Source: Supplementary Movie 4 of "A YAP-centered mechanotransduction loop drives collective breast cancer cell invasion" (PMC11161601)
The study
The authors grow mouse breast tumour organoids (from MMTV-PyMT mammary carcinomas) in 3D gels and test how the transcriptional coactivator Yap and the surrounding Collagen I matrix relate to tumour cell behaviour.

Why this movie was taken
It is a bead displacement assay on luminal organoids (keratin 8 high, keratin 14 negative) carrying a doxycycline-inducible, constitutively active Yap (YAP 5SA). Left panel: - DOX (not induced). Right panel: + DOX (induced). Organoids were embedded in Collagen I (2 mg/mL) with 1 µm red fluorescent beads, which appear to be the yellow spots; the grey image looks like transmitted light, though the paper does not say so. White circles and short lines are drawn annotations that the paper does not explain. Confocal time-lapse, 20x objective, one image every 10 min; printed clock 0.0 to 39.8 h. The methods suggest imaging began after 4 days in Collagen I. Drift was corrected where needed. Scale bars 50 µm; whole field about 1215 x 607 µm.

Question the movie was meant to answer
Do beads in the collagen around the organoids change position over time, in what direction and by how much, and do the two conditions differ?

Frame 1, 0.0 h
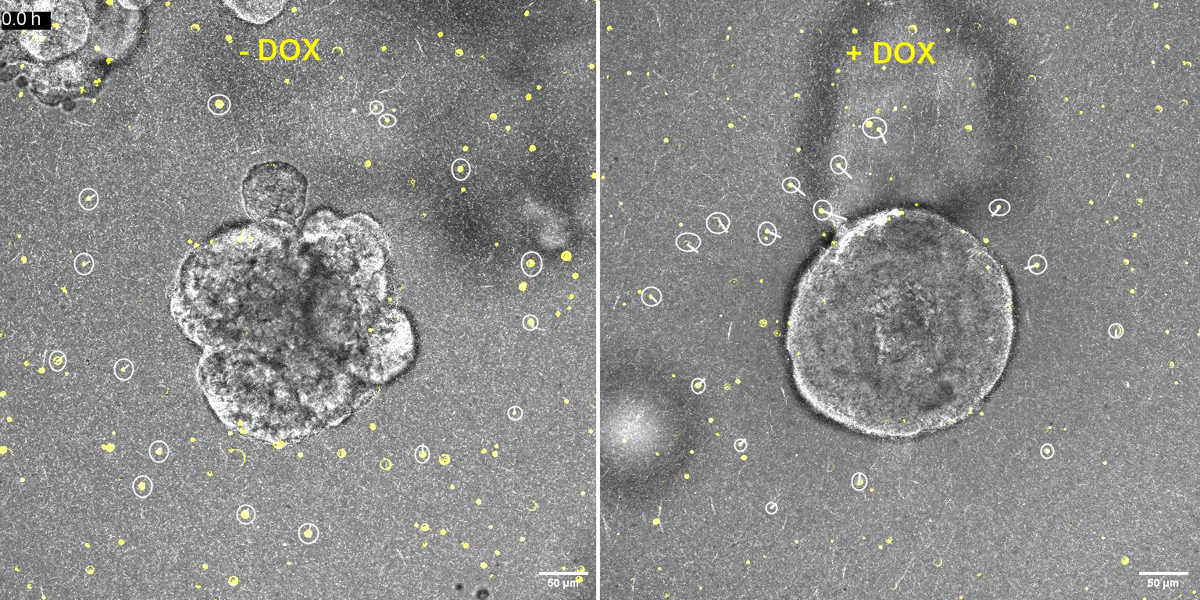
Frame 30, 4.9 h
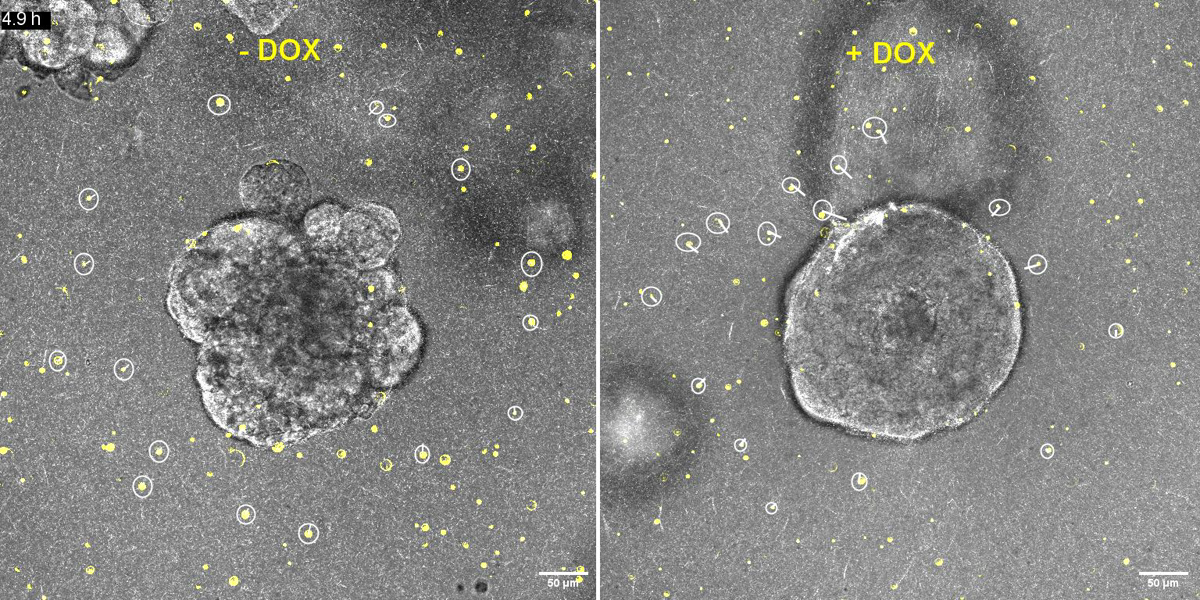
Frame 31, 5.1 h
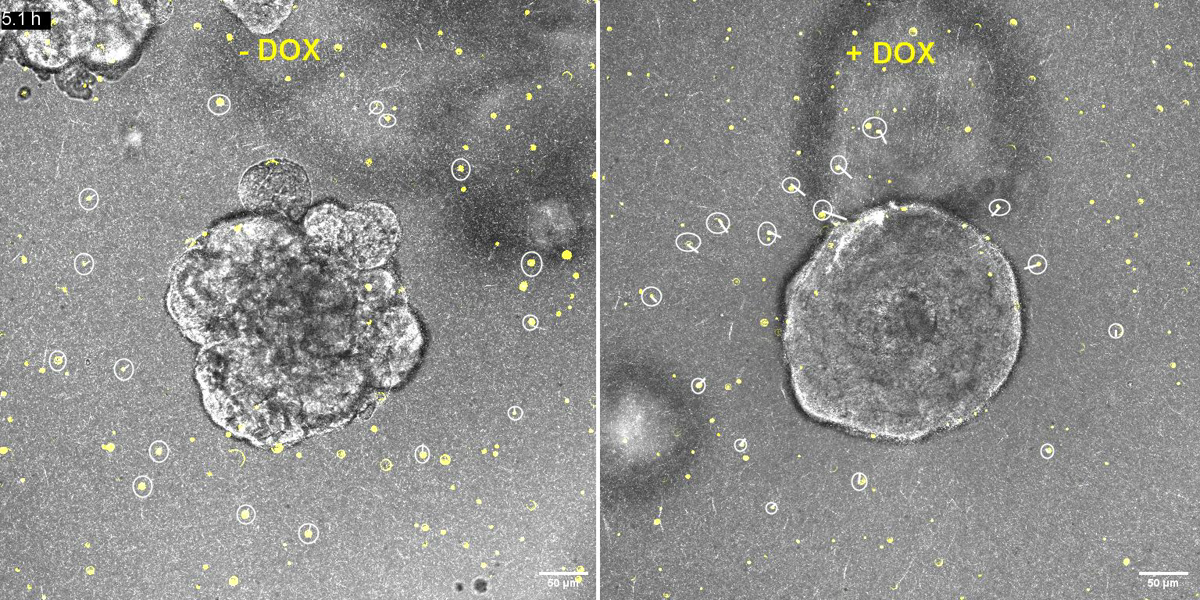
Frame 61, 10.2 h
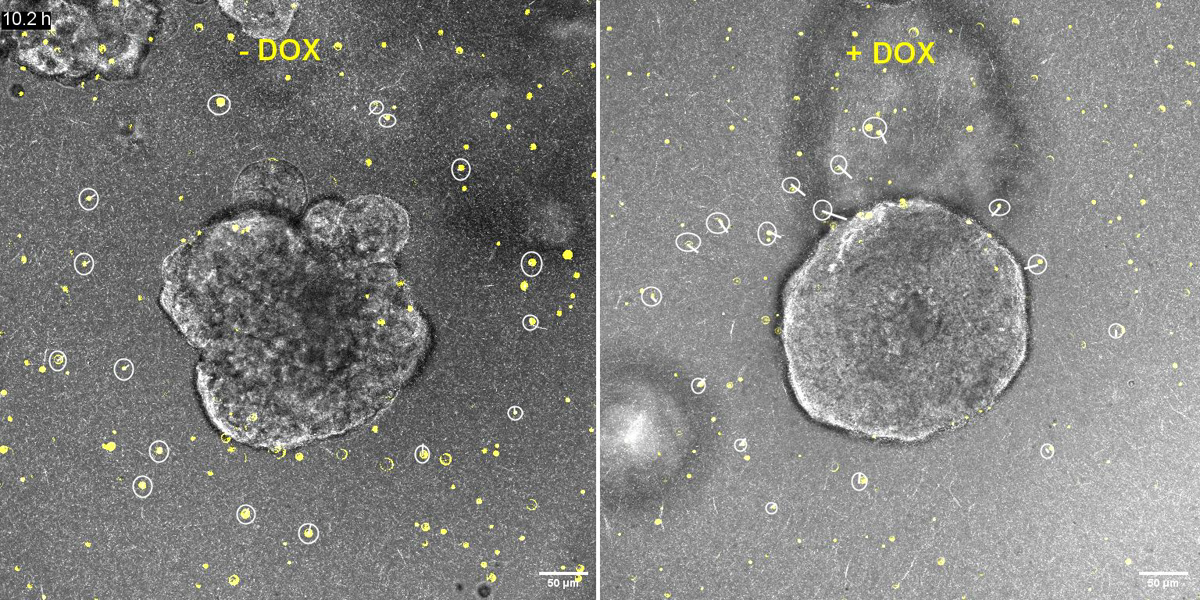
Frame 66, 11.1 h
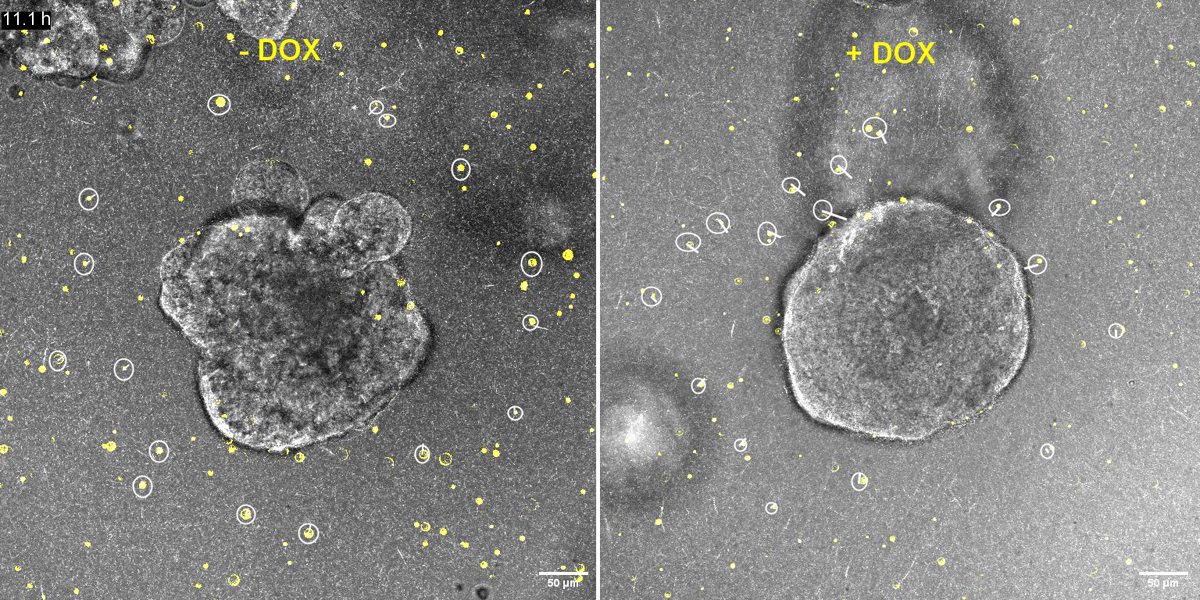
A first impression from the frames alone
The Yap 5SA organoid stops enlarging before its organoid-wide pull develops, while the uninduced one keeps expanding. Seen and measured in the notes: the induced organoid gains about 11% in width, mostly before 12 h, and then holds. Bead recruitment spreads around it by about 23 h and levels off after about 33 h. The uninduced projected area rises roughly 60%. Established: active Yap commonly promotes proliferation, so less expansion is not the simple prediction. Inference: contractile tension may compact the mass and offset growth, pulled-in collagen may confine it, or induction may slow division. The order, size plateau first and wide contraction later, favours a change in tissue mechanics over confinement by gathered matrix. One organoid per condition.

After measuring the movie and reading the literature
Tumour ball stops widening near pull onset
One tumour organoid with Yap switched on widened for half a day as fast as one uninduced organoid and then stopped, but its net pull on the collagen began 2-3 h before the size levelled off rather than after, so the claimed order and its mechanical meaning do not hold.

The untested parts come first. This is one organoid per condition in one focal plane, with no volume, division, inhibitor or DOX-only control. No cause can be shown.

The sizes are broadly as the first reader described. The induced organoid's area rises 16% by 12.2 h and 18.5% by 16.5 h, stays flat to 23 h, dips about two points and ends 19.5% up; its width gains about 10%. Part of the dip falls on a display brightness jump. The uninduced organoid gains about 65-70% with its lobes and late flat skirts, less before the final frames if lobes are cut off. The two expand equally until about 9 h.

The claimed order does not hold. The induced organoid's growth slows at 5.5 h and stops at 15.5 h (15-16 h). Sustained net inward bead movement begins at 12-14 h, peaks near 22 h and ends near 30 h, so net pull starts 2-3 h before the plateau. Other definitions give other orders: a single-break fit puts the slowing at 11.75 h, just before pull, and all-round pull at 18-24 h follows the plateau. There was also brief early pull, mainly upper left, at 1.5-6 h. An order this dependent on definition cannot argue against confinement by gathered collagen.

The bead timing survives changes of distance law and inner cut-off. The organoid's centre fitted better than eight false centres at 12-18 h and 18-24 h, although one corner came close in the first, so the field was lopsided then.

Growth and pull are inversely timed (rho -0.57 over 13 autocorrelated windows), and a little regrowth follows the end of pull. Three results speak against a causal link. The first slowing precedes sustained pull by about 7 h. The uninduced organoid pulls late while widening. In Movie 3, a different line over under 6 h, the strong puller enlarged 14% and the weak puller 12%. I put pull or confinement as a cause of the stop at about 25%; individual difference or slowing growth is likelier.

The paper plots only end-point displacement for this experiment (Fig. 4e). It reports unchanged growth for Yap knockdown and YTIP; I found no size result for Yap 5SA. The nearest paper shows CT26 spheroids expanding and pulling collagen together. What is left as new is one organoid's pause in widening around a delayed pull phase, of low interest until replicated with volume.

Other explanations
1. Ordinary difference between two organoids (smooth sphere beside a large defocused neighbour, against lobed mass near growing neighbours). For: n = 1 each, differing from frame 1. Against: equal growth to about 9 h. About 35%.
2. Slowing division or saturating growth unrelated to pull. For: rate falls from 1.9 to 0.9 points/h at 5.5 h. Against: regrowth after 30 h. No Ki67 or EdU for Yap 5SA found. About 25%.
3. Pull offsetting or compacting growth. For: timing of final stop. Against: as listed in best explanation. About 15%.
4. Confinement by gathered collagen. For: beads gather at the rim and pull precedes the plateau. Against: regrowth with matrix still gathered. About 10%.
5. Projection: growth in z in +DOX, flattening in -DOX (late flat skirts). No volume, so untested. About 10% as main cause, likely some contribution.
6. Artefact of segmentation, brightness or drift. Against: two filter widths and jump-free windows agree. About 5% for the plateau; the 2% dip is doubtful.
7. Doxycycline itself: no control in this movie, untested, included in 1 and 2.

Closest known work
Nearest: PMC4896628 (opened). CT26 spheroids in collagen I push nearby collagen outward by growth while pulling it inward further out. Same: expansion and pull coexist, collagen gathers at the surface. Differs: no Yap; pull starts at seeding. Left as new: only that in one Yap 5SA organoid widening paused around a delayed pull phase and resumed after.
PMC7192581 (opened): spheroids and tumoroids pull beads inward, mostly monotonically, with no outward phase despite proliferation.
PMC11069407 (opened): glioblastoma spheroids pull collagen whether they expand or contract.
PMC10731024 (opened): stiffer collagen raises Yap activity yet lowers proliferation in breast spheroids.
PMC11078555 (opened; only its abstract matched): traction against tissue surface tension in breast spheroids.
PMC11161601 (source, opened): end-point pull only.

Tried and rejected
Texture mask for +DOX merged with the defocused neighbour; replaced by edge tracing. Edge tracing for -DOX cut off lobes; replaced by texture mask. Plateau before net pull: rejected by the two-break fit; the one-break fit leaves it near-simultaneous. "Pull always stops growth": rejected by Movie 3 and late -DOX. My own first report called the plateau-pull link about 40% likely; lowered to 25% because the first slowing precedes sustained pull.

